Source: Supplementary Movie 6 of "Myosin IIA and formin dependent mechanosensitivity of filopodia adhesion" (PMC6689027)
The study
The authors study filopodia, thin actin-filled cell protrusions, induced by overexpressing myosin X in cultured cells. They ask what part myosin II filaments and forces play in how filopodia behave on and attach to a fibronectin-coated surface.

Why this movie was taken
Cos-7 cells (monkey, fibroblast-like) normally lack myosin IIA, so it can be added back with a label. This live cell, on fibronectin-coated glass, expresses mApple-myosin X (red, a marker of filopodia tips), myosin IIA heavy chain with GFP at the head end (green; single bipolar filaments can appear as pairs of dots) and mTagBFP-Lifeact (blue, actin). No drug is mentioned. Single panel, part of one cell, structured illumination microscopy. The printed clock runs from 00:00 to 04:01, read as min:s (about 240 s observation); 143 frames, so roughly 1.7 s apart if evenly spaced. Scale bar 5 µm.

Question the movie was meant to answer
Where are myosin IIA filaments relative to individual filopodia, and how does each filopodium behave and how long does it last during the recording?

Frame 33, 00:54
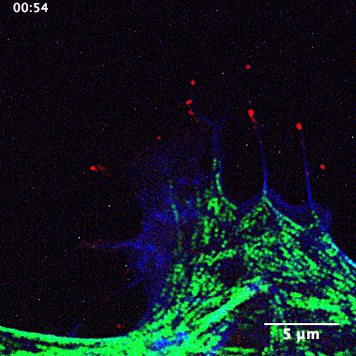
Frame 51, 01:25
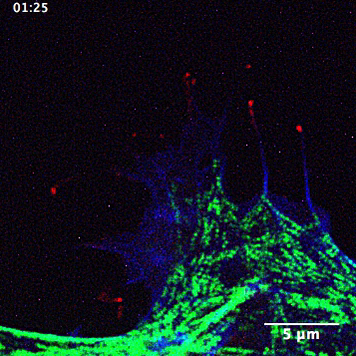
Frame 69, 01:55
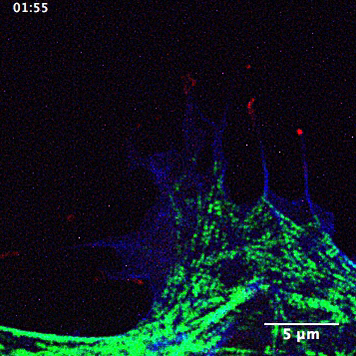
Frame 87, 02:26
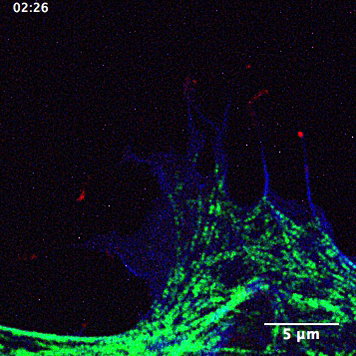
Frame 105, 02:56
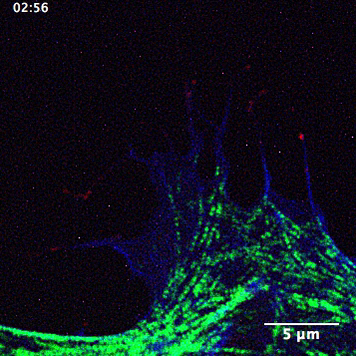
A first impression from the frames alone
The 'lost' filopodium tip may have run out of the field and come back. Seen: after the bright tip cluster fades (about 00:28-00:44), an isolated compact myosin X spot lies roughly 4 µm farther out at 01:01 and is nearly at the field edge at 01:08. A faint spot reappears at that edge by about 01:48-01:55. Myosin X then shifts inward stepwise along the same line and comes to rest just ahead of the curved actin spike by about 03:12. The notes treat the first event as tip loss. Inference: the tip complex may have been carried on a long, Lifeact-dim extension and later drawn back. About 4 µm in about 17 s is close to the other myosin X runs here. If so, this IIA-poor filopodium lasted most of the movie, and the lifetime contrast between the two sides is smaller than it looks. The spot could instead belong to a different filopodium or to detached material.

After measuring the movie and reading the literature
A 'lost' filopodium tip ran out and returned
In one filmed filopodium, the one the paper uses as its example of lacking myosin IIA and losing its tip, a small part of the tip apparently ran outwards beyond the figure crop and the filmed field, and the actin shaft kept lengthening to the end of the movie.

Two things remain untested. No membrane label shows a process joining the filopodium to the far spot, and a search for a link while the tip was far out found none. The tip was also out of view for about 25 s. With those limits, the pixels mostly support the first reader, for one filopodium in one cell.

As the bright myosin X cluster fades, a small spot leaves its outer end at frame 25, is above noise to frame 29, buried to frame 34, and bright from frame 35 to the field edge at about frame 43. A path search joining the visible parts scores 33.8; 0 of 600 empty-background searches and 0 of 39 searches at the same place at other times reach that. A rival path from a neighbouring spot also gives a weak excess, about 3 null sd at most against about 9, so another filopodium is unlikely but not excluded.

The cluster was not carried out whole. It drifted inward and lost most of its signal in place; the runner held about a tenth of its peak flux. This resembles known second-phase elongation, in which a new tip starts from an old one and changes direction. One neighbour in this movie does much the same in plain view. None of the three other movies opened was measured for it; one looks similar by eye.

Myosin X re-enters at frame 59 and moves inward, far above nulls in all three segments tested, stopping near x=55. The actin shaft lengthens about fourfold through the movie and ends overlapping it.

This is the filopodium shown in Fig. 2c as lacking myosin IIA. Its panels stop at 99 s, when the tip is at the field edge and outside the crop, though the actin spike is still visible. In Fig. 2d, 0 of the 4 IIA-free bars at 240 s comes from this cell; its longest is about 186 s. That suggests it was scored as lost, but one part-time bar from this cell reaches 240 s and the bars are not named. My own measure of IIA at the base is low in the circle, with clear puncta a little further in late on, so part-time scoring is possible.

The paper's contrast stands: 45 of 54 IIA-associated filopodia outlasted the movie against 4 nonassociated, and one case cannot shift it. A fair test would rescore lifetimes by shaft and censor tips that leave the field. What is new is the case, not the process.

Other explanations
A) A different filopodium rooted near (120,265) (about 0.13). For: a bright spot appears there in f35-36 at the same y and time as the far spot; the f35-43 path is nearly horizontal; searches from there exceed their null means in 6 of 6 starts, the best 22.9 against 0 of 400 nulls (max 22.7). These starts were tried after the fact and share their end with the preferred path. Against: the preferred path is about 9 null sd above its nulls, against about 3 at most here, and the clear f25-29 peaks begin at the old cluster.
B) Entry from outside the field: excluded for the outward leg; about 0.2-0.25 for the return leg, though the material ends on this filopodium's own axis.
C) Detached fragment or vesicle (about 0.05). For: no visible link. Against: directed run, then inward motion ending on the shaft; the paper describes a hardly visible tether in Movie 12.
D) Whole cluster carried out: rejected, most signal dispersed in place.
E) Bleaching, hot pixels, spliced frames: rejected.

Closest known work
Nearest: PMC5651867 (He 2017; passages read): multi-cycle elongation by myosin X, with COS7 cells in the study; a second extension starts at an existing tip, with a sharp change of direction, about 2.4 µm per phase. Same process. Left as new: only this case, in which most of the cluster is left behind, the new segment is Lifeact-dim and the tip leaves the field and apparently returns, in the very filopodium displayed as having lost its tip.
PMC11527427 (eLife 2024; passages read): second-phase elongation of Myo10 puncta in U2OS cells, median 110 nm/s; the speed here is of that order. It cites Watanabe 2010, not found or opened.
PMC6689027 (source; passages read): same filopodium without the excursion.
PMC2682576 (search opening only): durable long extensions need actin; relevant to the Lifeact-dim segment.

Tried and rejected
First spatial nulls ran into other filopodia and were replaced. A link between shaft and far spot f34-64 was not found; the same measurement finds the late thread. The first IIA test failed on hot pixels. Repeated with them masked: in a circle set at the measured base the maximum is 6-21 sd, against about 140-290 sd in the stress-fibre zone, so low but not zero; in a circle further in (x=150) it reaches 58-96 sd from f100. Lack of IIA therefore depends on where the circle is placed, and part-time association is not excluded. Same-place windows in a check were mixed with the returned tip (max 57.7) and were separated by time in a check.

